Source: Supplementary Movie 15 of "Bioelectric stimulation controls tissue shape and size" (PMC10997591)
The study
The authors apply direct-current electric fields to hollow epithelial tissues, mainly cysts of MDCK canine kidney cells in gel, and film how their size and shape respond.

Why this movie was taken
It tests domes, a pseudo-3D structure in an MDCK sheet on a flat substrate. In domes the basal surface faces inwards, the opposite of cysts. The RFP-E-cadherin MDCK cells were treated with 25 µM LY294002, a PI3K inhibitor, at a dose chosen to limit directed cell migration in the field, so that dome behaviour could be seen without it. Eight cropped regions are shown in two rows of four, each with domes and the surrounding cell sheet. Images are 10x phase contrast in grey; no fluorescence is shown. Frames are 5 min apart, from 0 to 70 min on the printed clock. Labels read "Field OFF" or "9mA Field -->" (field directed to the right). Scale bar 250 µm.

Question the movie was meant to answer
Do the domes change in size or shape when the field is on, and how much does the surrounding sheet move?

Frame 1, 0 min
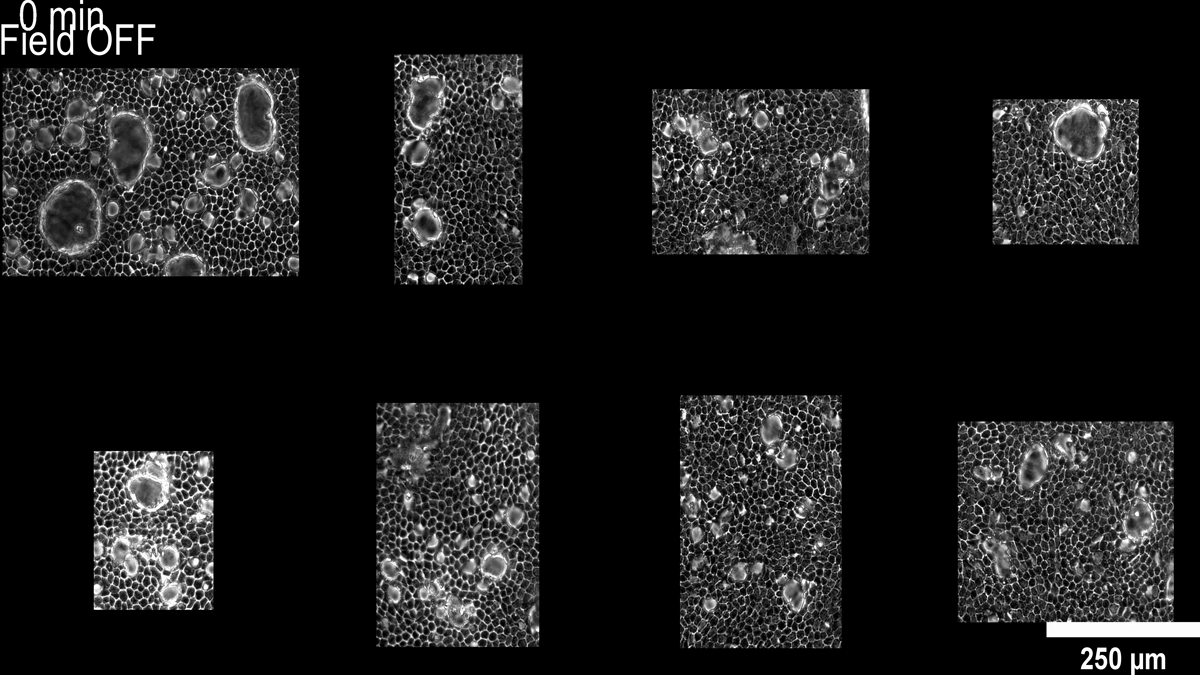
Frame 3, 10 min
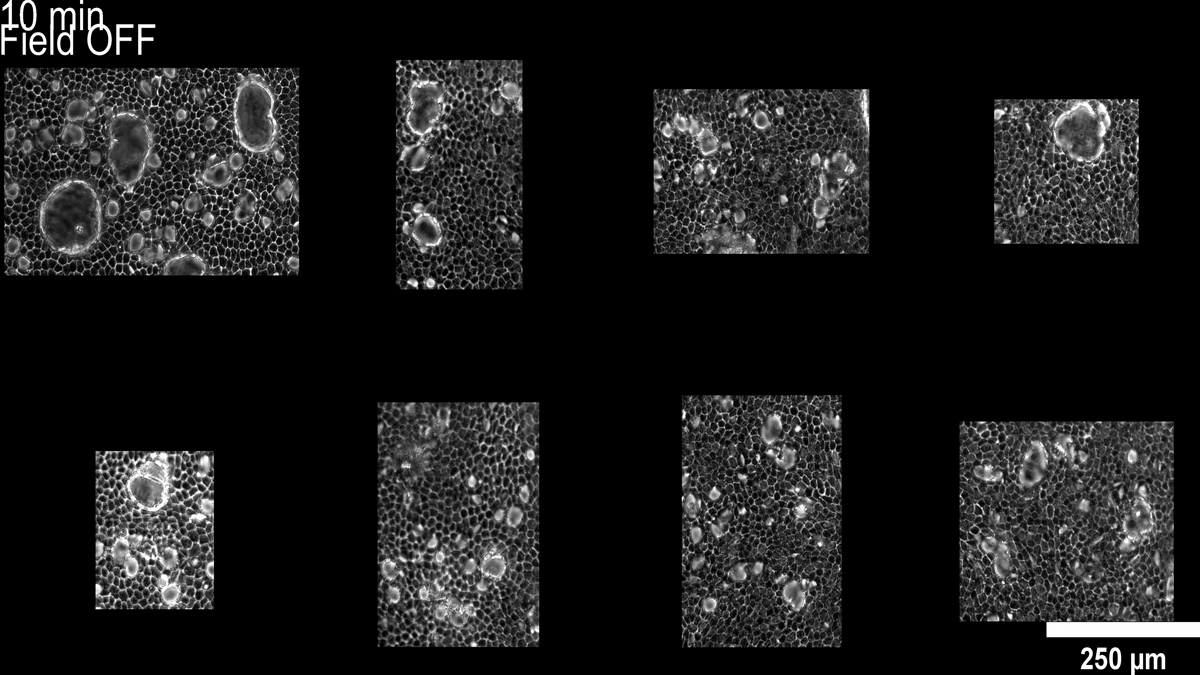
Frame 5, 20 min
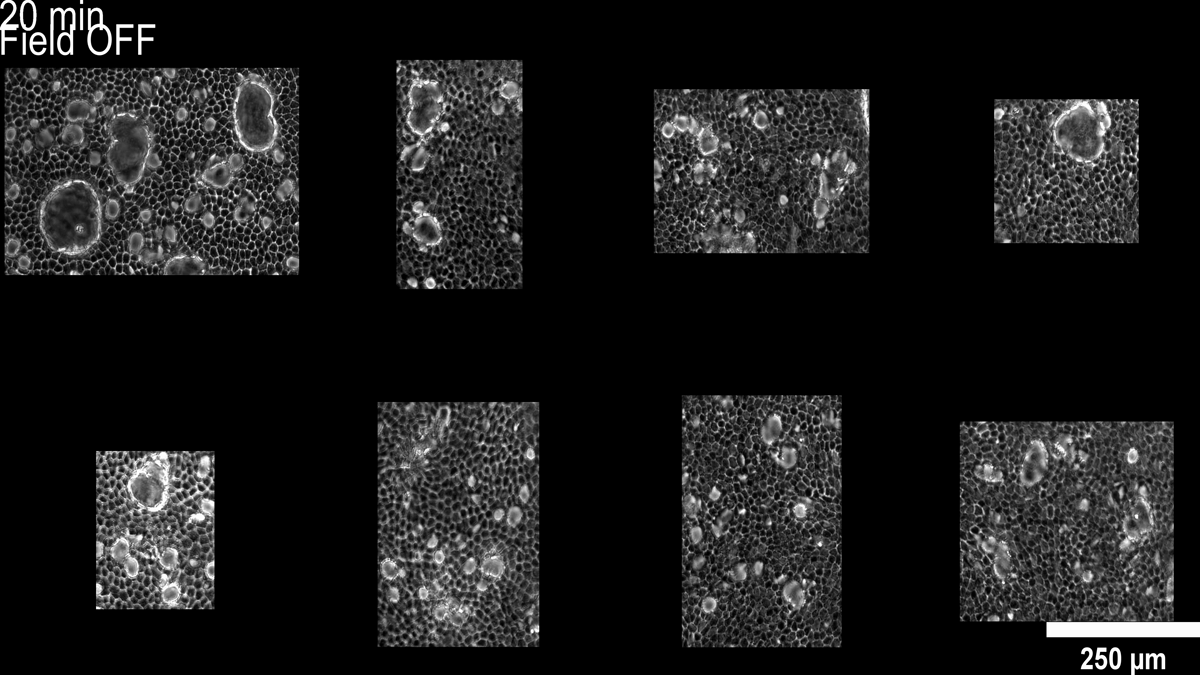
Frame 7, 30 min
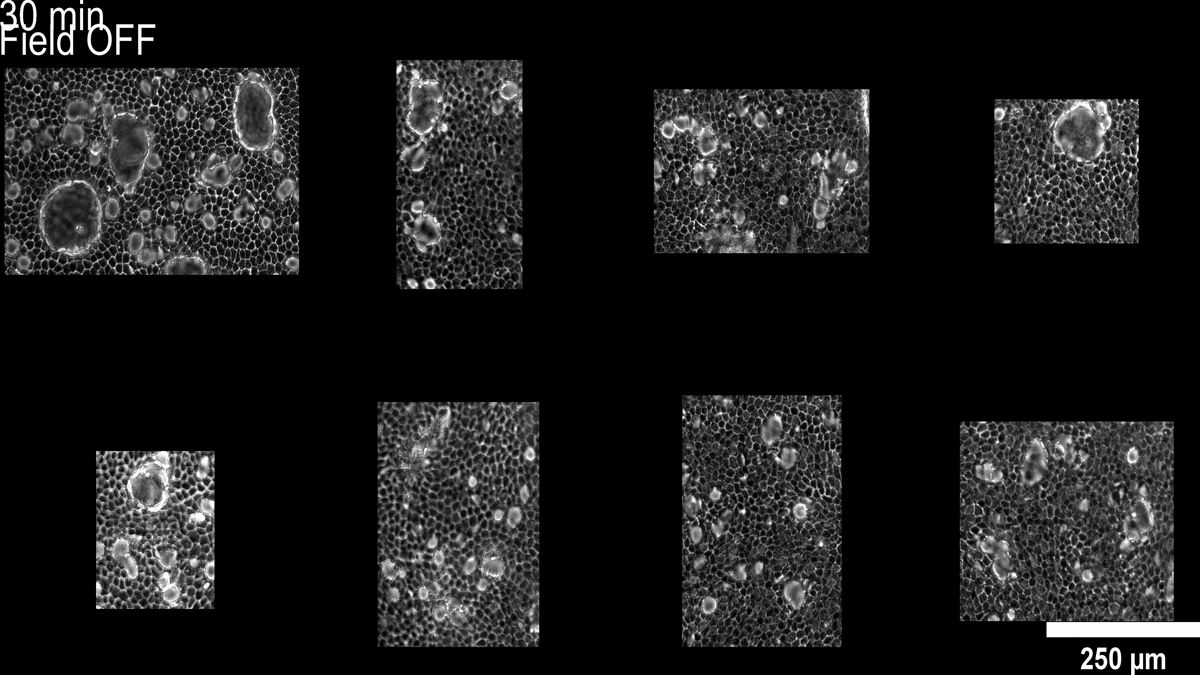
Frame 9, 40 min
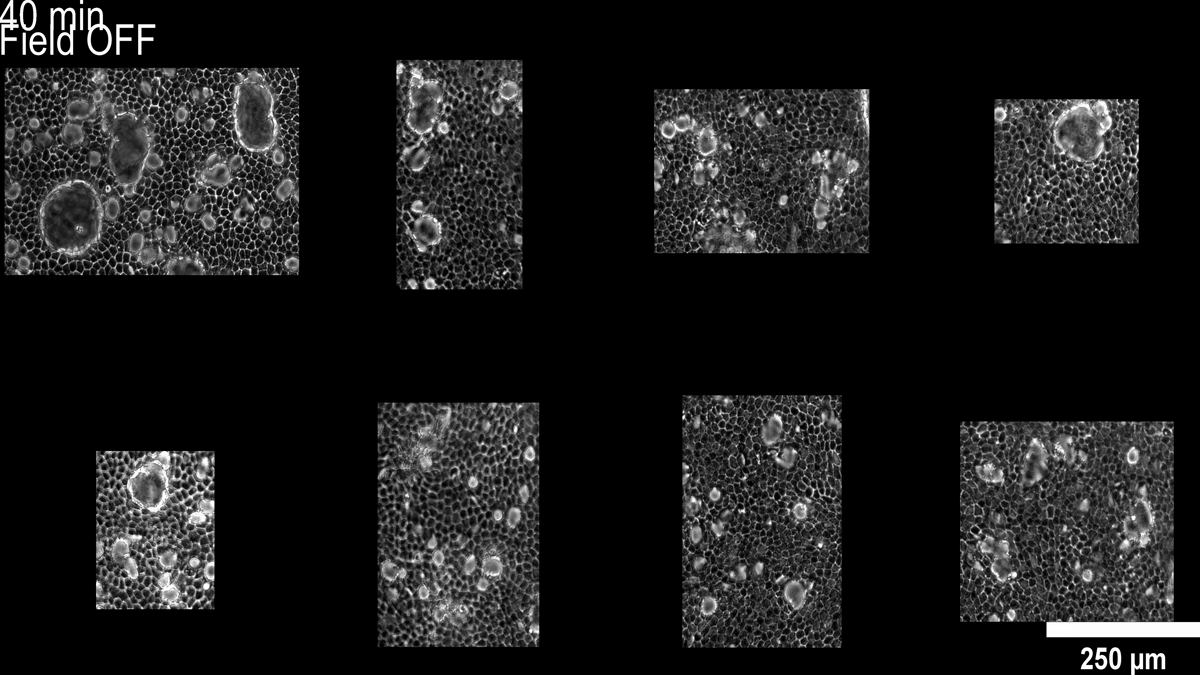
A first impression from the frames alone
Dome response appears to change sign when PI3K is inhibited. Seen here: swelling within 10-15 min of field. From the companion movie as recorded in the summary, not from these frames: untreated domes shrink within 10-20 min as migration starts. Inference: the field may act twice, with rapid transport filling domes and migratory traction or junction remodelling draining them; LY294002 may remove only the second. The drug could instead alter transport, leak or cortical tension directly. The untreated sheet had moved little at the matching time, which weakens the idea that bulk migration alone drains domes early.

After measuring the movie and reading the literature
Field swells drug-treated domes, shrinks untreated ones
With the field on, most measured domes in one movie of LY294002-treated kidney cells swelled within about 15 minutes while most measured domes in one movie of untreated cells shrank, a contrast the source paper already reports; why the drug changes the outcome is untested.

First, what is missing: no movie blocks migration without PI3K inhibition, and there is one phase-contrast movie per condition. The cause of the contrast is therefore untested, and the counts below describe two recordings.

The contrast itself is there. In the LY294002 movie all 11 reliably traced domes were above their late field-off average at 70 min, median 1.37. A stricter test narrows this: 8 of 11 exceeded their own largest field-off area by more than 5%; two only equalled it and one was 4% above. The first field frame with the image shift (60 min) is unreliable, with traces jumping both ways, so the claim rests on 65 and 70 min. The confocal section supports real height gain.

In the untreated movie 14 of 16 domes were more than 5% smaller at 70 min, two were unchanged, and 15 of 16 had lost over 15% by 80 min. Equal field-off intervals up to 50 min gave at most 1 of 16 such losses per 10 min, against 5 of 16 in 50-60 and 9 of 16 in 60-70. Dome area recovered after field off. A slight decline in segmented area before the field counts against a perfectly stable start. Early swelling was not clear but cannot be excluded at 10 min sampling.

The first reader's timing caution holds. Median sheet displacement in 60-70 min was near zero, and tissue close to domes was no faster than tissue farther away (0.40 versus 0.44 px). Bulk translation does not start the drainage. Stress without displacement might.

The paper already reports untreated deflation, proposes failure from electrotactic stress, uses LY294002 to remove electrotaxis and sees inflation (Supplementary Fig. 19). Its Fig. 5 shows PI3K inhibition in cysts only. The nearest other paper opened, PMC9050750, shows MDCK domes are pumped up by the cells, which fits the filling half.

I put 0.5 on field-driven filling opposed by a PI3K-dependent draining process, 0.3 on a direct drug effect on transport, leak or tension, and 0.15 on different starting states. What remains new is the early timing of untreated drainage, a small point. A second inhibitor, a PI3K-independent migration block and one-minute resistance and volume records in one chamber would decide between them.

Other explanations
1) Direct drug effect on transport, leak, junctions or tension, not on migration: about 0.3, untested. LY294002 has known off-targets (ABC transporters; PMC3560972, search abstract only). 2) Starting state or selection: eight chosen crops of mostly small domes versus a full field of large inflated domes in another chamber: about 0.15. Partly against: small untreated domes also shrink or vanish. Partly for: the largest treated domes barely grow. 3) Focus or contrast step as the whole cause: about 0.03. The 60 min frame is disturbed, but growth continues at 65 and 70 min, new dark interiors appear and the confocal section shows height. 4) Untreated domes swell briefly first: not excluded. 6 of 16 were above 1.05 at 60 min, but 4 of 16 already were at 50 min with the field off, and sampling is 10 min. The exact field-on moment within the 50-60 min interval is not known.

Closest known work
Nearest: PMC10997591 (the source, opened): same observation and the same two-process reasoning. Left as new: only the early timing measured here. PMC9050750 (opened by keyword): MDCK-II domes are pressurised by active pumping, order of 200 Pa; no matching passage on domes under an electric field or PI3K inhibition. PMC10690596 (opened by keyword): dome cell mechanics by AFM; no hits for electric, deflat, collapse or LY294002. PMC3621860 (abstract only): electrical modulation raises MDCK transepithelial potential. Nine searches returned no other report of domes in a field.

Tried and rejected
Untreated traces with misplaced seeds discarded, redone. First flow run failed, redone with a known-shift control. Texture segmentation counts dark sheet patches at 70-80 min; used only for the long course. Post-collapse traces at 100 min catch neighbouring cells and were not used. Test for faster motion next to draining domes in 60-70 min: negative. Size trend kept as indicative only. P values treat domes in one recording as independent and do not describe experimental repeats.

